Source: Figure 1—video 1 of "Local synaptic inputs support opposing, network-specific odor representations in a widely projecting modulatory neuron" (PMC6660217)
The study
The authors use two-photon calcium imaging, electron microscopy and modelling in adult Drosophila to ask how a widely projecting serotonergic neuron, the CSDn, responds to odors in different olfactory brain regions.

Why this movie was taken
It shows CSDn neurites in one region during odor stimulation, in a live female fly expressing GCaMP6s (brighter when calcium rises), probably with R60F02-Gal4. The caption gives the region as the antennal lobe; no label in the frames confirms this, and a companion movie shows the lateral horn, so a file swap cannot be excluded. Left: basal GCaMP6s fluorescence, greyscale, with clock. Right: ΔF/F of the same field; colour bar -0.2 (blue) to 0.5 (dark red), zero in light blue. Methods describe mean z-projections of 6–8 planes, 6–7 volumes per second, with odor for 1 s after the first 2 s; the odor is not named and no stimulus mark is seen in the supplied frames. Clock 0 to 9.9 s. Scale bar 20 µm.

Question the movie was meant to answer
Does calcium in the CSDn neurites change around odor delivery, and if so in which direction, when and where?

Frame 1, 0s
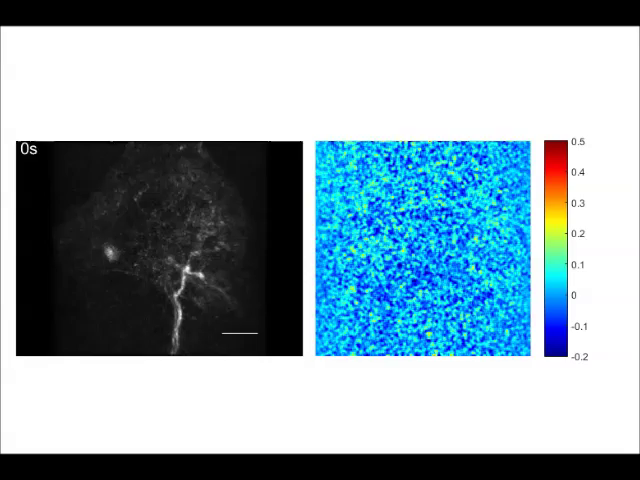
The CSDn is a serotonergic neuron, one per brain hemisphere, and other work shows that it sends neurites through both antennal lobes and into higher centres such as the lateral horn. Here a thick, smooth neurite enters the neuropil, splits, and gives rise to fine, beaded branches that spread across a rounded territory tens of micrometres wide. The caption calls this the antennal lobe, though the arbor alone does not prove it. A compact bright body beside the arbor could be a soma or a dense neurite cluster.

In the lobe, olfactory receptor neurons excite projection neurons and local interneurons, many of them GABAergic. CSDn branches both receive synapses and release transmitter there, so local calcium reflects the balance of excitation and inhibition as well as spikes arriving from elsewhere. The experiment asks whether odor raises GCaMP6s fluorescence, as net excitation should, or lowers it from a tonically active baseline, as inhibition should.

For now the neuron appears to be at rest: by the stated protocol, odor is still about 2 s away. ΔF/F is fine speckle scattered around zero that does not trace the trunk or branches, so it is probably photon noise. The visible resting fluorescence does not by itself establish tonic firing.

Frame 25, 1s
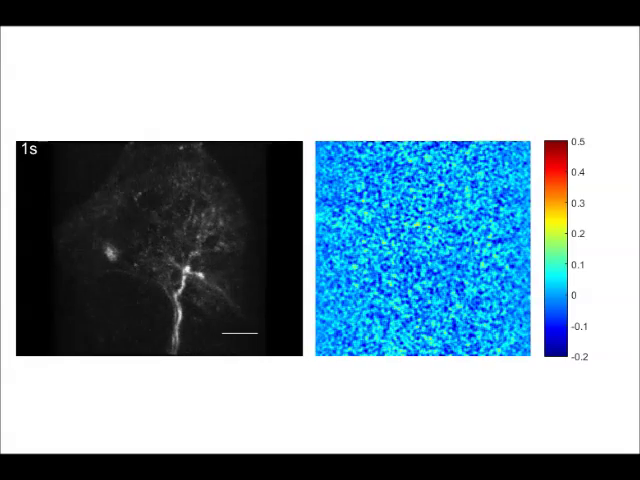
The CSDn neurites stay at their pre-odor resting level, with no sustained or spatially organised calcium change through the first second. ΔF/F still flickers by roughly 0.1 either side of zero in grains that reshuffle from moment to moment, and neither the trunk, the branch point nor the beaded arbor stands out from its surroundings. The speckle looks slightly weaker by 1 s, but with no outline of the neuron in it, this is better read as a change in noise than in calcium.

GCaMP6s decays slowly, so a strong burst of spikes should have left a coherent rise along the neurites lasting several volumes; none is seen. Steady firing remains possible, because ΔF/F absorbs constant calcium into its baseline. Small local signals could also be buried in this noise. By the stated protocol odor is still about 1 s away, so this stretch serves as the reference: a real response should follow the arbor and outlast the flicker.

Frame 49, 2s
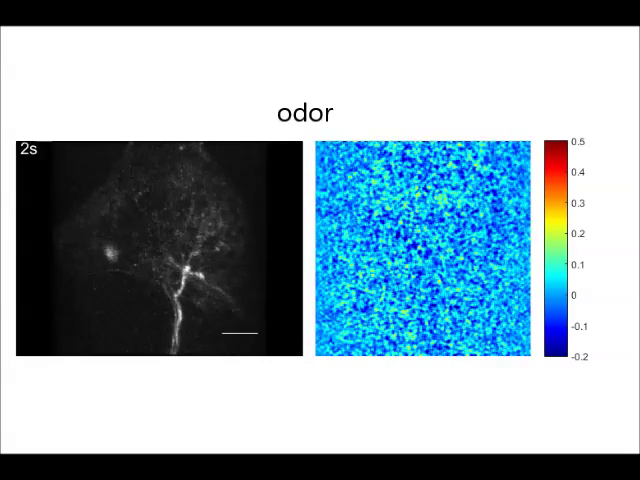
The CSDn is still close to its resting calcium level as the odor period begins: the word "odor" now appears at 2 s, in line with the stated protocol. From 1 to 1.9 s ΔF/F only reshuffles around zero, and the trunk, branch point and beaded arbor keep their resting GCaMP6s brightness within about 1%, so the pre-odor baseline shows no drift.

At 2 s the speckle coarsens in both directions, back to the scatter it had in the first half second. The quieter stretch between probably supplied the baseline for ΔF/F, so this coarsening says nothing about calcium. A slight excess in the upper arbor, about 0.03, and a dimming of roughly 3% in the resting picture of the fine branches are both too small to call after one volume.

A delay is expected. Odor must reach the antenna, receptor neurons must fire and drive lobe circuits, and GCaMP6s must then follow the calcium change. Inhibition could appear later still, because the indicator releases calcium slowly.

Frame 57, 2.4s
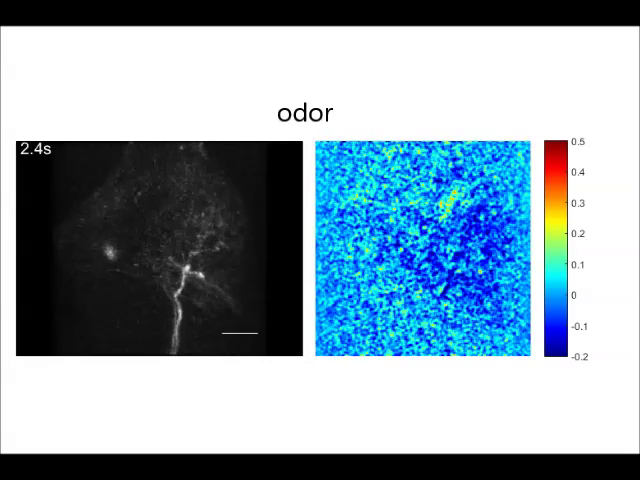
The CSDn now shows its first organised response: calcium falls over much of the branched arbor beyond the main split. At 2.2 s the fall is only a faint bias on the side with denser branches; by 2.4 s it is a broad area with many grains between -0.1 and -0.2, while the surrounding field still flickers around zero. A fall this early implies some resting calcium to lose, consistent with tonic activity, and suggests that odor-driven inhibition outweighs excitation here. If this is the antennal lobe, GABAergic local interneurons are a likely source, though the movie does not show them.

The response is not uniform. A small elongated patch in the upper arbor rises to about 0.2–0.3 and persists from 2.2 to 2.4 s, possibly a locally excited set of neurites. A thin positive–negative streak near the branch point hints at slight tissue movement, which could contribute to both changes, so their persistence matters.

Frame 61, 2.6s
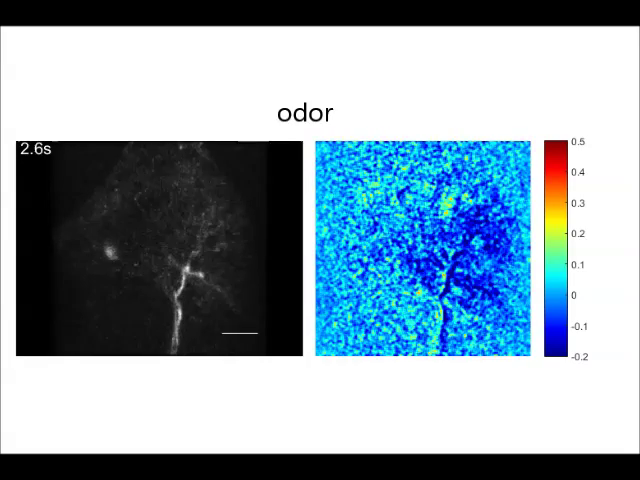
The CSDn's calcium fall deepens and now follows the neuron's own shape, which noise would not do. It averages about -0.09 over the affected arbor and -0.12 in the brightest beads, and runs along the lower side branch, while the field beyond the neurites stays around zero. Odor-driven inhibition probably keeps voltage-gated calcium channels shut or reduces spiking while pumps clear calcium. The gradual deepening over a few volumes fits slow calcium unbinding from GCaMP6s, so the inhibition itself may have begun earlier and more sharply. Less calcium would be expected to reduce serotonin release here.

The trunk behaves in two ways. Just below the split, a net loss of about 0.07 remains when its whole width is averaged, so the fall seems to include this thick stretch. Farther down, a dark line is paired with a positive rim and the two cancel, the signature of a small sideways shift rather than a calcium change. The raised upper patch weakens slightly, to about 0.09, but remains, leaving local excitation or movement both possible.

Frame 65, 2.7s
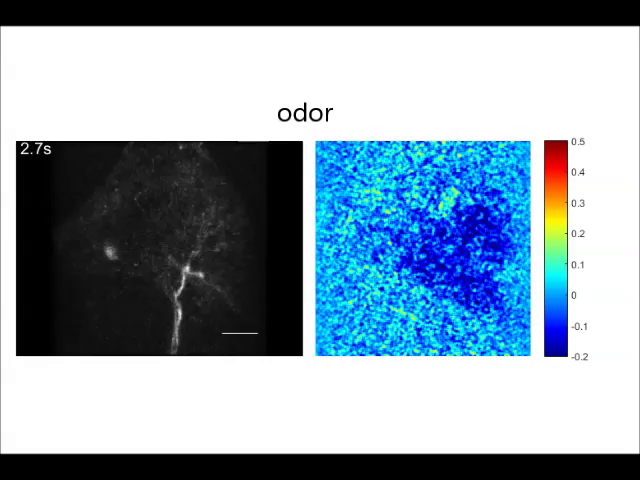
The CSDn's calcium fall strengthens and joins into a nearly continuous zone across the branched arbor, averaging about -0.11 and reaching about -0.16 in the brightest beads, while the surrounding field stays near zero. The paired dark and positive lines along the trunk vanish within one volume, faster than GCaMP6s would normally recover, so they were probably movement. The fall keeps deepening at the same steady pace, roughly 0.025-0.03 per volume, so that brief shift cannot explain it.

The thick neurite takes part too. Between the split and the bend at the arbor's edge it has lost about 0.10, as much as the fine branches, whereas below the bend the incoming trunk has lost only about 0.02. The boundary therefore lies between the branched territory and the neurite that feeds it, not between thin and thick neurites. Inhibition probably acts inside the neuropil, where synapses would be expected, although fine branches overlying the trunk in the projection could add to its apparent loss.

The raised upper patch persists at about 0.07 without the trunk lines, which makes local excitation more plausible, though unproven.

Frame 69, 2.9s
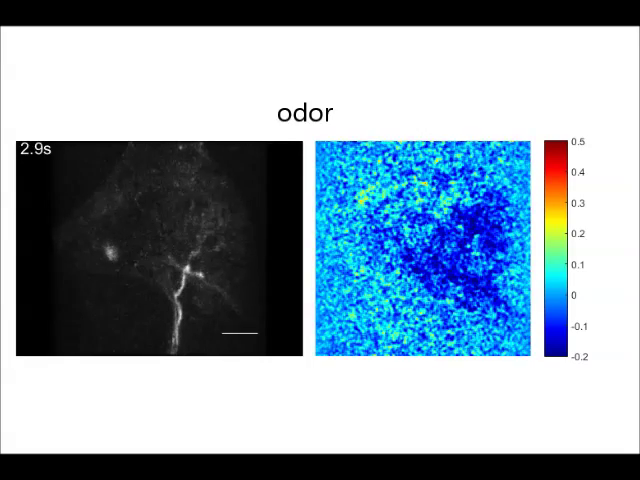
The CSDn's calcium stays low across the arbor as the 1 s odor nears its scheduled end. The fall covers almost the same territory and averages about -0.10, no deeper than before. Only a few percent of the area sits at the bottom of the scale, so the levelling is not just a display limit. Ongoing inhibition may have brought calcium entry and clearance to a new, lower balance. The incoming trunk below the bend has lost only about 0.02, while the stretch just below the split remains down with the branches, at about -0.12.

The raised upper patch weakens to about 0.05 but does not disappear, and a second patch farther across the upper arbor, which has built up since about 2.4 s, now averages about 0.08. Each is roughly 12-14 µm across, about the scale of a glomerulus. Both appeared only after odor onset and both stay in place, so locally excited neurites are a reasonable guess. In other experiments CSDn processes in the lobe respond to acetylcholine as well as to GABA and glutamate (PMC5030083). Slight movement is not excluded.

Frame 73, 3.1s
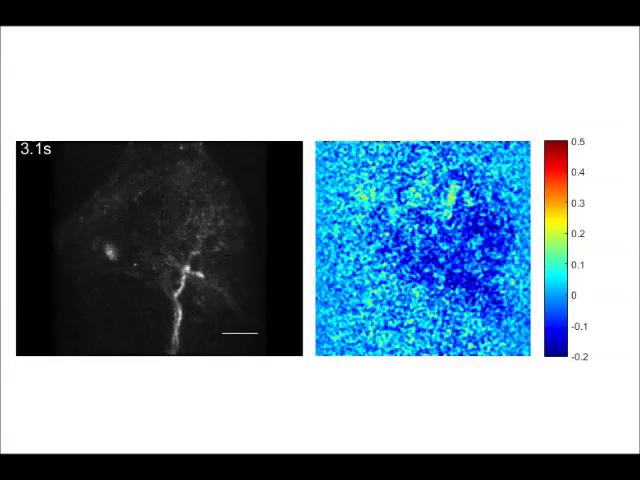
The CSDn's calcium starts back toward rest as the odor period ends: the "odor" label is present at 3 s and gone by 3.1 s. The fall covers much the same territory but has eased from about -0.10 to -0.08 on average, several times the volume-to-volume noise before odor, and the resting fluorescence of these branches brightens in step. Recovery this early is slightly surprising, because odor takes time to clear and GCaMP6s must rebind calcium before it brightens. Inhibition may already have been weakening during the odor, as lobe responses adapt, rather than stopping only when delivery stops. Most of the loss is still present, so the CSDn remains below its resting level just after odor offset.

The two raised patches in the upper arbor hold their places at about 0.07 each, close to the inhibited zone. Their persistence through the odor argues against noise and against a momentary shift. Locally excited branches fit better, although a lasting small displacement could look similar.

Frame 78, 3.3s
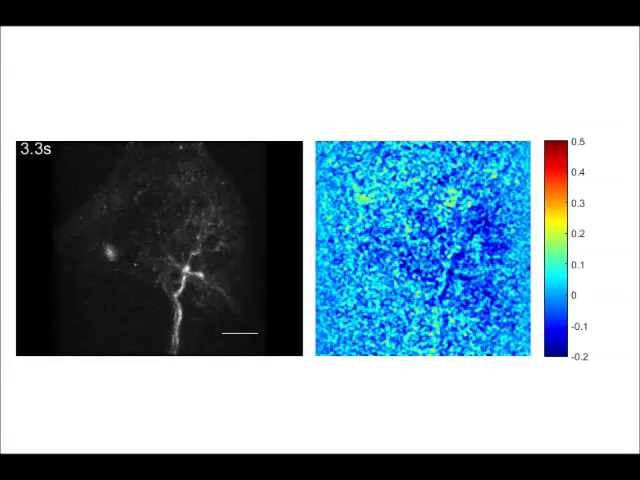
The CSDn's calcium climbs about halfway back across the arbor after odor, but remains below rest. The loss thins from about -0.08 to -0.05 on average, leaving scattered grains with a firmer core on the densely branched side. This step of about 0.03 per volume is no larger than the steps by which calcium fell, so it needs no sudden event: waning inhibition probably lets calcium re-enter, and GCaMP6s follows.

Paired positive and negative lines return along the trunk near the split, marking another small sideways shift. Below the bend they again leave almost no net change. Since calcium fell and is now recovering at a steady pace whether or not such lines are present, movement seems to add fine edges rather than to set the depth of the fall. The 3.2 and 3.3 s pictures are the same volume, so they count as one measurement.

Both raised patches in the upper arbor stay in place at about 0.06-0.07, still compatible with local excitation.

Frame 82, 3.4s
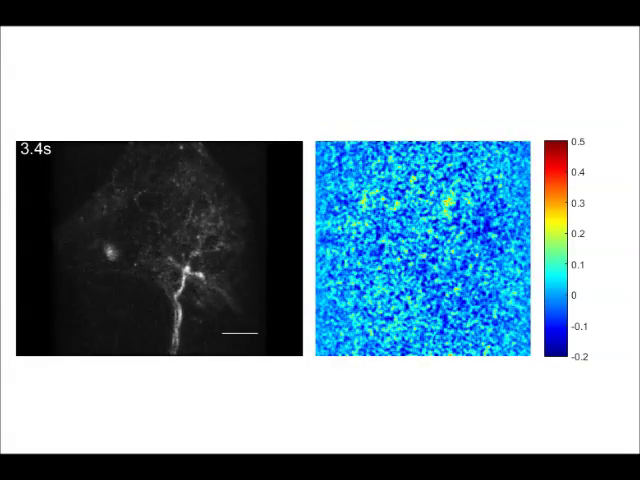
The CSDn's calcium moves close to rest across the arbor, roughly 0.4 s after the odor label disappeared. The connected area of loss breaks into grains scattered around zero, leaving a weak bias of about -0.02 overall, strongest on the densely branched side. Release from inhibition probably lets spiking or local calcium entry resume. The climb is steady, about 0.03 per volume, and recovery is taking about as long as the fall did, which suggests that inhibition fades over several tenths of a second rather than ending at once; the indicator's own delay blurs this.

The paired lines along the trunk vanish, while the recovery continues at the same pace as in the previous volume, so movement is not needed to explain it.

The raised patches in the upper arbor persist, the nearer one at about 0.08, without the trunk lines. Calcium is therefore still high there while the neighbouring branches are only regaining their resting level. That difference within one arbor fits local excitation, although a lasting local displacement is still possible.

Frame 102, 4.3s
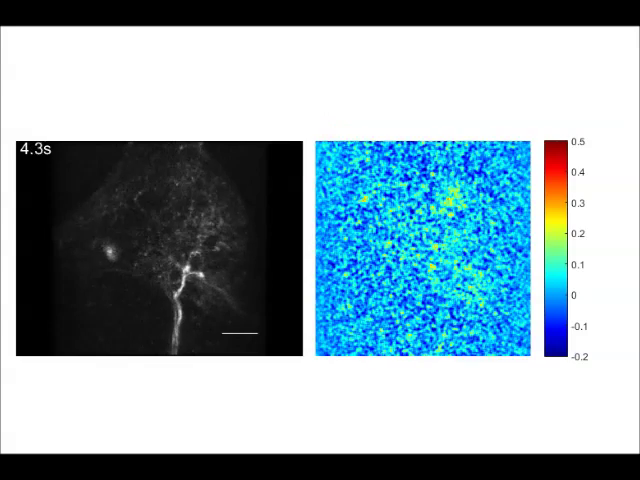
The CSDn's calcium returns to rest across the arbor, then rises slightly above it. By about 3.7 s the average over the inhibited zone is back at zero. From about 3.9 s an excess builds in a band running from the upper patch through the dense branches to the split and lower side branch. By 4.3 s it averages about 0.06 in that band and about 0.03 over the whole zone that had lost calcium. It is hard to see grain by grain, but averaging makes it clear, because the surrounding field stays flat.

One possibility is rebound: inhibition can leave channels primed to open, so calcium entry briefly exceeds its resting rate. Delayed excitation after odor offset would look similar. A short dark line along the trunk near 3.7-3.8 s suggests slight movement, but the excess outlasts it and spreads far beyond the trunk.

The nearer raised patch stays in place at 0.08-0.10 and the farther one at about 0.04-0.06. A signal that began with the odor and stays in the same spots for about two seconds fits slowly decaying GCaMP6s in locally excited neurites, though a lasting displacement is not excluded.

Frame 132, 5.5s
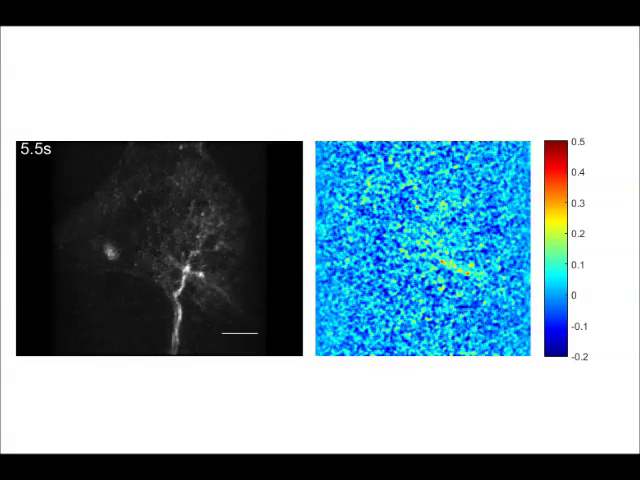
The CSDn shows no renewed inhibition after odor; instead its calcium stays a little above rest. The excess peaks at about 4.6-4.7 s, near 0.03 over the formerly inhibited zone and 0.07-0.08 in the band around the split. The diffuse part then falls to about 0.01 by 5.5 s, while the band around the split stays near 0.05-0.06. A rebound fading in the outer branches could explain the first part, but a lasting excess near the split fits a brief rebound less well.

The main split and its short side branch show sharper signals, with grains of about 0.3-0.4, at 4.5 and again at 5.5 s and little in between. They come and go faster than GCaMP6s usually decays, so they probably report small movements of bright neurites. These shifts bring no broad loss, which makes the earlier fall harder to blame on movement.

The nearer raised patch declines gradually, from about 0.09 to 0.05, without jumping whenever the sharp edge signal appears. That slow decline resembles GCaMP6s decay more than displacement.

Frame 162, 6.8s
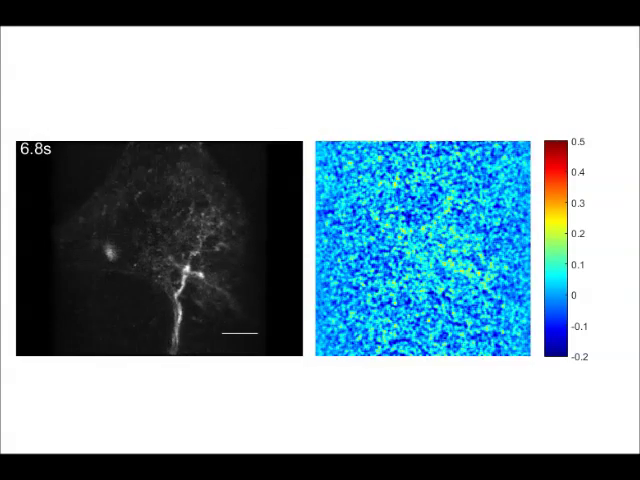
The CSDn's branches stay slightly above resting calcium more than 3 s after odor, with no second fall. Inhibition therefore appears to have ended without lasting suppression, and the neuron has probably regained its ongoing activity, although GCaMP6s here cannot resolve spikes.

The excess around the split and lower side branch holds steady at about 0.05-0.07, and over the wider inhibited zone it is about 0.01-0.02. Differences between successive volumes are no larger than the noise before odor, so the apparent gathering near 6.1-6.3 s and thinning near 6.6 s should not be read as bursts. A raised resting level, from more tonic activity or slow clearance of calcium, is one explanation; a small lasting change in focus is another.

The sharp line at the main split fades by 5.9 s, again fast for GCaMP6s and consistent with movement, but the side branch itself stays raised. The nearer raised patch in the upper arbor remains at about 0.05, and the farther one has sunk to about 0.02, so both are fading slowly rather than vanishing.

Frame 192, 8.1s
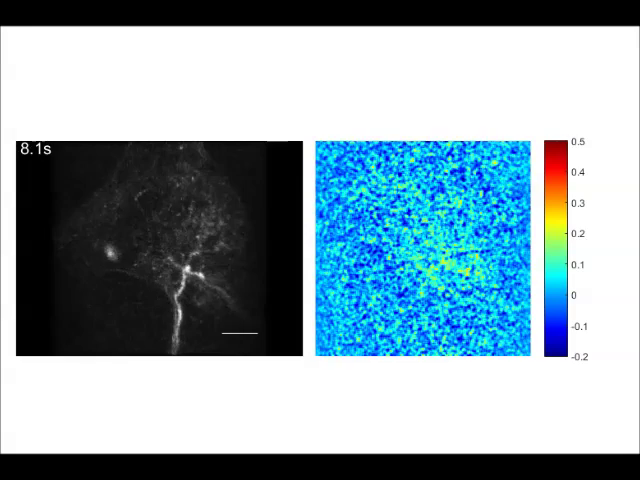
The CSDn shows no second inhibition. Its calcium stays slightly above rest in the branches around and beyond the main split, about 5 s after the odor label disappeared. The excess there averages 0.05-0.06 in every volume from 7.0 to 8.1 s, and about 0.03 over the wider zone that had been inhibited. Because it is always present, the changing pattern of brighter grains near the split, side branch and dense branches is better read as noise on a steady raised level than as calcium that keeps coming and going.

A level that holds for several seconds is longer than a brief inhibitory rebound would usually last. Higher tonic activity could produce it, and so could a small, lasting focus shift: the fine branches look less crisp at 8.1 s, although compression may contribute. The thick neurite between the bend and the split shares the rise, at about 0.04-0.06, whereas the incoming trunk below the bend stays near 0.01-0.03. This is the same division of the neuron that marked the fall. The brief fall during odor remains the clearest response.

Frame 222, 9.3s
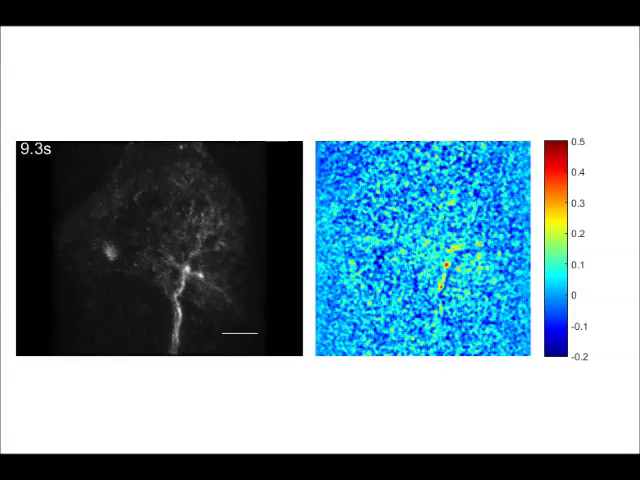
The CSDn's branches stay slightly above resting calcium about 6 s after odor, with no second inhibition. The excess around the split keeps its level, 0.05-0.07 in successive volumes, and about 0.02-0.03 over the wider zone; its apparent thinning at 8.3 s and 9.1 s is within the noise. A steady raised level fits a lasting change in tonic activity, or a small lasting change in focus, better than separate bouts of activity.

The trunk now gives the sharpest signal, but probably not from a calcium rise. A narrow line with grains of about 0.3-0.4 appears along it at 8.4-8.5 s, fades over the next two volumes and returns at 9.2-9.3 s with a short extension at the split. Averaged across the trunk's whole width, the change is only a few hundredths. A burst travelling along the neurite should brighten its full width and fade more slowly with GCaMP6s, and the branches show no matching broad rise. Slight displacement of the bright trunk is likelier, although no clear dark partner confirms it.

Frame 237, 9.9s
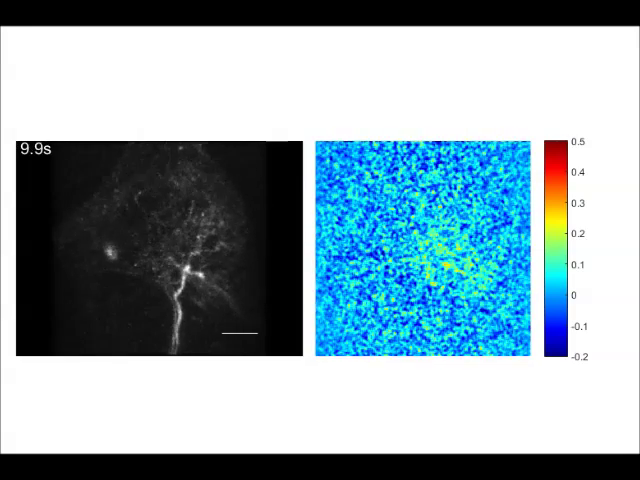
The CSDn ends the recording with calcium slightly above rest in its branches, nearly 7 s after odor, with no second inhibition. The trunk line seen at 9.3 s is gone by 9.4 s, too fast for GCaMP6s decay, which strengthens the case for displacement. A sharp rise at the split and along its short side branch at 9.6 s weakens by 9.7 s and probably has the same cause.

At 9.9 s the excess averages about 0.07 around the split, dense branches and lower side branch, and 0.035 over the whole territory that lost calcium during odor. This is at the upper end of a level that has held since about 4 s. Raised tonic activity could produce it, as could a lasting focus change; its duration argues against a simple rebound.

Overall, calcium falls through the branched arbor and the thick neurite just inside it from about 0.2 s after odor onset, reaches about -0.11 near 0.7 s, and returns to rest within about 0.7 s of odor's end, while two small patches in the upper arbor rise. Odor-driven inhibition of a tonically active neuron is the likeliest explanation. In whole-cell recordings most odors suppress CSDn firing, and blocking GABA or glutamate receptors removes this (PMC5030083). The source of inhibition and the spike rate are not visible here.

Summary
The CSDn is a serotonergic neuron whose thick neurite enters the neuropil, splits and spreads into fine, beaded branches. Other work shows that its processes in the antennal lobe carry both input and output markers and respond to GABA, glutamate and acetylcholine (PMC5030083), so their calcium reflects local excitation and inhibition as well as arriving spikes. From 0 to 2 s, GCaMP6s shows no organised change. The odor label appears at 2 s, and by 2.2 s calcium is falling through the branches and the stretch of thick neurite just below the split. The fall deepens steadily to an average of about -0.11 at 2.7 s and about -0.16 in the brightest beads, over a territory some 50 µm across. Odor probably recruits inhibition, perhaps from GABAergic and glutamatergic local interneurons, that lowers calcium entry while pumps clear what remains. Recovery starts at about 2.9-3.1 s, as the label disappears, is half done by 3.3 s and complete by 3.7 s. Two roughly glomerulus-sized patches in the upper arbor instead rise after odor onset and fade slowly over seconds. From about 4 s to the end, calcium around the split stays about 0.05-0.07 above rest, with no second fall. Sharp, brief signals along the trunk and split are probably movement.

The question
Yes: calcium falls around odor delivery, throughout the branched arbor and strongest on its densely branched side. Averages over the affected zone are -0.03 at 2.2 s, -0.06 at 2.4 s, -0.09 at 2.6 s, -0.11 at 2.7 s, -0.08 at 3.1 s, -0.05 at 3.3 s, -0.02 at 3.4 s and zero by 3.7 s. The surrounding field stays within about 0.01 of zero, and the paired fluorescence picture dims in the same place by up to about 15%, so the fall is not a product of the ΔF/F display. The fluorescence picture leads by about one volume, leaving the timing uncertain by roughly 0.15 s. The fall and recovery proceed at a steady pace whether or not the trunk shows signs of movement, and later shifts bring no such loss. The companion movie, labelled lateral horn, shows a rise around its odor period instead, so a fall is not what odor delivery or this imaging produces everywhere. In whole-cell recordings most odors suppress CSDn firing (PMC5030083), which agrees. This is one recording without a no-odor control, its region is unconfirmed, and the source of inhibition is not visible.

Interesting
1. The thick neurite between the split and the bend at the arbor's edge loses about as much calcium as the fine branches, whereas the trunk below the bend loses only about 0.02. Inhibition may act within the neuropil and weaken outside it, which neurite thickness alone does not explain; overlying fine branches could exaggerate the loss in the thick stretch. Moderate confidence in the difference, low in its cause. Single-plane voltage imaging above and below the bend, with a calcium-insensitive fluorophore to correct for movement, would test this.

2. Two patches about 12-14 µm across, in the upper arbor, rise to about 0.07-0.11 with odor while most of the arbor falls, and decline over several seconds. Local excitation, perhaps in particular glomeruli, could produce them; a lasting small displacement is the main alternative. Low to moderate confidence. Several odors, a glomerular marker and knockdown of acetylcholine or GABA receptors in the CSDn could separate these.

3. After recovery, calcium around the split settles about 0.05-0.07 above its pre-odor level and stays there to the end, with fluctuations little larger than the noise. A lasting rise in tonic activity is possible, but a small persistent focus change could look similar. Moderate confidence in the excess, low in its cause. Longer no-odor recordings with simultaneous electrophysiology and the same movement control would help.

